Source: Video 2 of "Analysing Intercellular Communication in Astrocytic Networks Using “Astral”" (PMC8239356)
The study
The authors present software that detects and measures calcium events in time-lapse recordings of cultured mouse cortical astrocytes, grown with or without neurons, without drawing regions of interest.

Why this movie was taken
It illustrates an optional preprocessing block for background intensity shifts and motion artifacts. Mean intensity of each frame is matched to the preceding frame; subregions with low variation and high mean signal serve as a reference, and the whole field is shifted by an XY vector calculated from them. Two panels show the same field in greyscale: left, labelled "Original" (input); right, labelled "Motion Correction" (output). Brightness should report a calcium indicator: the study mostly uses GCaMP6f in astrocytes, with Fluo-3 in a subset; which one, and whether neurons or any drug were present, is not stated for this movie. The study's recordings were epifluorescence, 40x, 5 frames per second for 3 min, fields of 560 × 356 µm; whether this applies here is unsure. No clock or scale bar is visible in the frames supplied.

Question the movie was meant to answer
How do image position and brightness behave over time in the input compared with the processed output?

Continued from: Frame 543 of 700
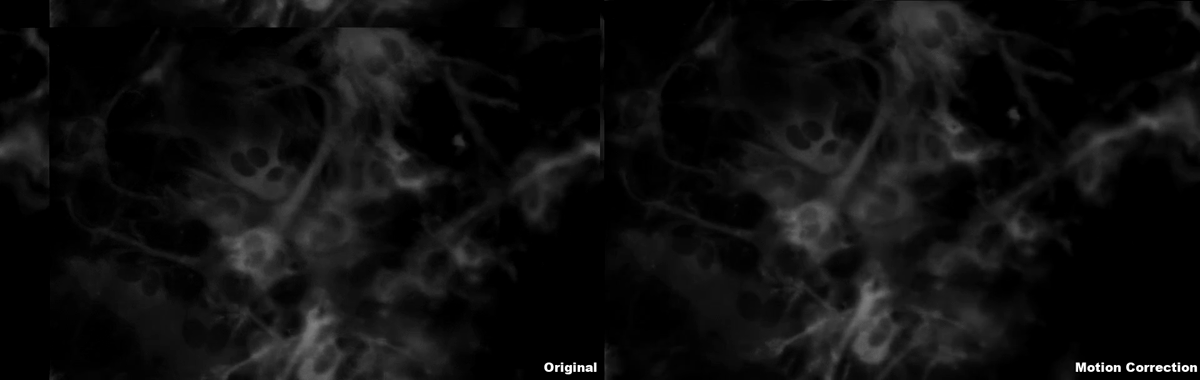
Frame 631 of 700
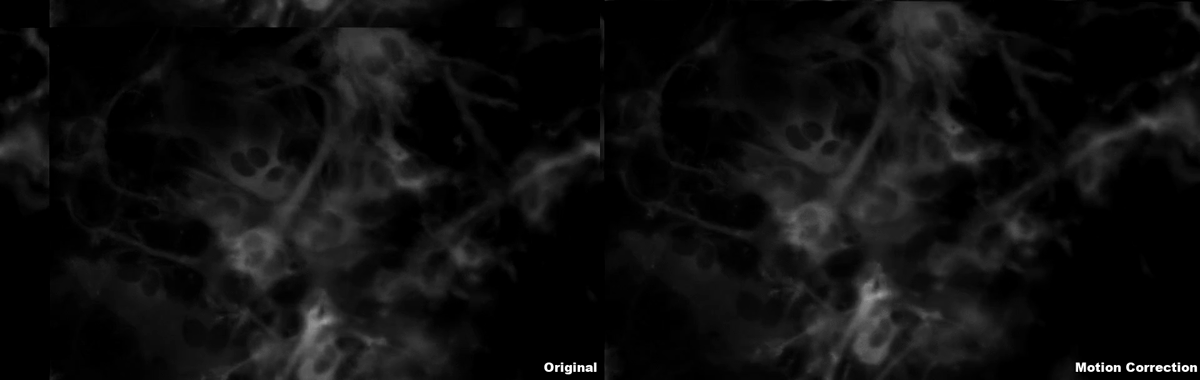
Calcium continues to rise in small compartments scattered across the network while the somata stay near rest. The isolated spot beside the branching processes peaks around frame 545, then fades over tens of frames but remains faintly visible in place. This favours a fixed process tip clearing its calcium over a drifting particle.

The side branch beyond the lower soma flares at one point at 572, is dim by 587 and partly brightens again by 616–631, so that site can signal repeatedly. A new spot near the long process at the network's edge appears around 569, extends to a second spot by 587 and is gone by about 611, suggesting brief spread within a fine process. The foot of the thick arching process brightens at 558 and 590, and a small curved process beside it at 602.

The fork then flares strongly. Its narrow extension peaks around 617–619, its base around 619–621 and its outer prong at 623–627, as the base declines. The prong again follows the base, as it did around frames 215–223, but the narrow extension rises with the base or slightly before it. Calcium therefore takes no fixed route through the fork, and its branches may have separate release or entry sites.

The input holds its displaced position, and both panels show the main events.

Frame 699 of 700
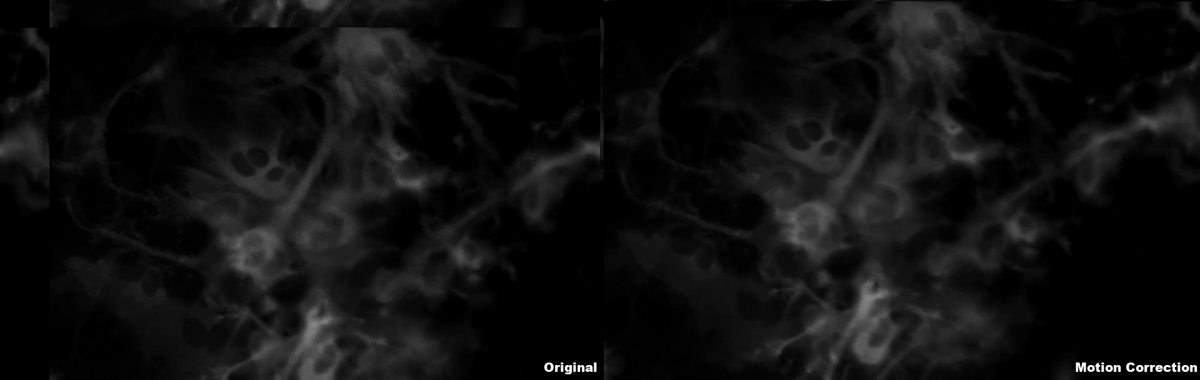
Fine astrocyte processes keep raising calcium locally to the end of the movie, while most cell bodies stay near rest. An isolated thin process in the dark space beyond the network, barely visible at 631, is bright along its length by 635, dimmer by 654, faint at 665 and gone by about 695. It holds its place as it fades, which fits entry or store release followed by pumping better than drifting debris, though it fades more slowly than most events here. Its parent cell cannot be seen, and it could be a neurite if neurons are present.

The base of the fork declines from its earlier flare through 663, yet its outer prong brightens again around 643–651 and the narrow extension around 647–651. These ends can therefore signal without the base. The side branch beyond the soma also weakens. Towards the end, an arc at the rim of the dim central soma brightens around 691–695, beaded spots light beside the long process at the network's edge between about 683 and 695, and at 699 the wedge in the dark gap beside the fork lights once more. Beads could mark separate release sites or varicosities.

No network-wide wave appears. The input stays displaced, and both panels retain these local signals.

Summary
Cultured cortical astrocytes form an overlapping network in which calcium rises mostly as brief local events in fine processes, while the cell bodies stay near rest. In astrocytes generally, such rises come from release by internal stores or entry across the membrane, and pumps then clear them; this movie cannot show which source acts.

Small flickers begin within the first 25 frames. Activity then recurs most often around the lower bright soma: in the far part of the thick process (131, 162), the thin branched-tip process (121, 139), the forked process (215, 279, 347, 363, 427, 519, 620) and the oblique process and side branch (335–339). Strong events also occur elsewhere: in a branched process at the network's edge (187–189), in a flat sheet of cytoplasm where the rise spreads outward from a focus (247–255), and beside the upper soma cluster (331). A typical event stays above half its peak for about 12 frames, or roughly 2–3 seconds if the usual 5 frames per second applies; no clock confirms that. Rises often run in sequence through neighbouring processes, but no network-wide wave is seen.

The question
The movie answers the position part clearly and the brightness part only partly. In the input, all cells shift together without deforming, sideways around frames 55–67 and 211–225 and along the perpendicular axis around 447–455. If the usual field size applies, the totals are roughly 45 µm and 25 µm. Displaced cells reappear at opposite edges, so the shifts were probably added digitally. The output holds the cells in place to within about 1 µm and keeps the local calcium events with the same timing and similar size. Once the shift is removed, mean brightness over the cells stays within about 4% in both panels, with no lasting whole-field step, so intensity matching is hardly tested here.

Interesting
Some process sites signal repeatedly beside a nearly steady soma, notably the fork, the side branch and the wedge below the central soma. They could be hotspots with their own stores or entry channels. I am confident of the recurrence, but not of the mechanism. Removing external calcium, or comparing IP3R2-knockout astrocytes, would help: in mouse cortex, losing IP3R2 strongly reduces spreading waves, while microdomain events become smaller but not less frequent (PMC5524333).

Processes on opposite sides of the lower soma rise in bouts, in staggered order each time (335–347, 407–447, 507–527), and the order differs between bouts. Within the fork, the outer prong sometimes follows the base (215–223, 619–627), sometimes leads it (343–347) and sometimes rises alone (643). This could reflect shared transmitter input or coupling between cells, and chance is quite possible. Longer recordings tested against shuffled event times, then purinergic or gap-junction blockers, would distinguish these; sparse labelling would show which cell owns each process.

The central cell keeps several dark ovals throughout. They could be multiple nuclei, vacuoles or gaps between overlapping cells; I am sure they persist, but not what they are. A nuclear dye, a membrane label and confocal sections would tell.

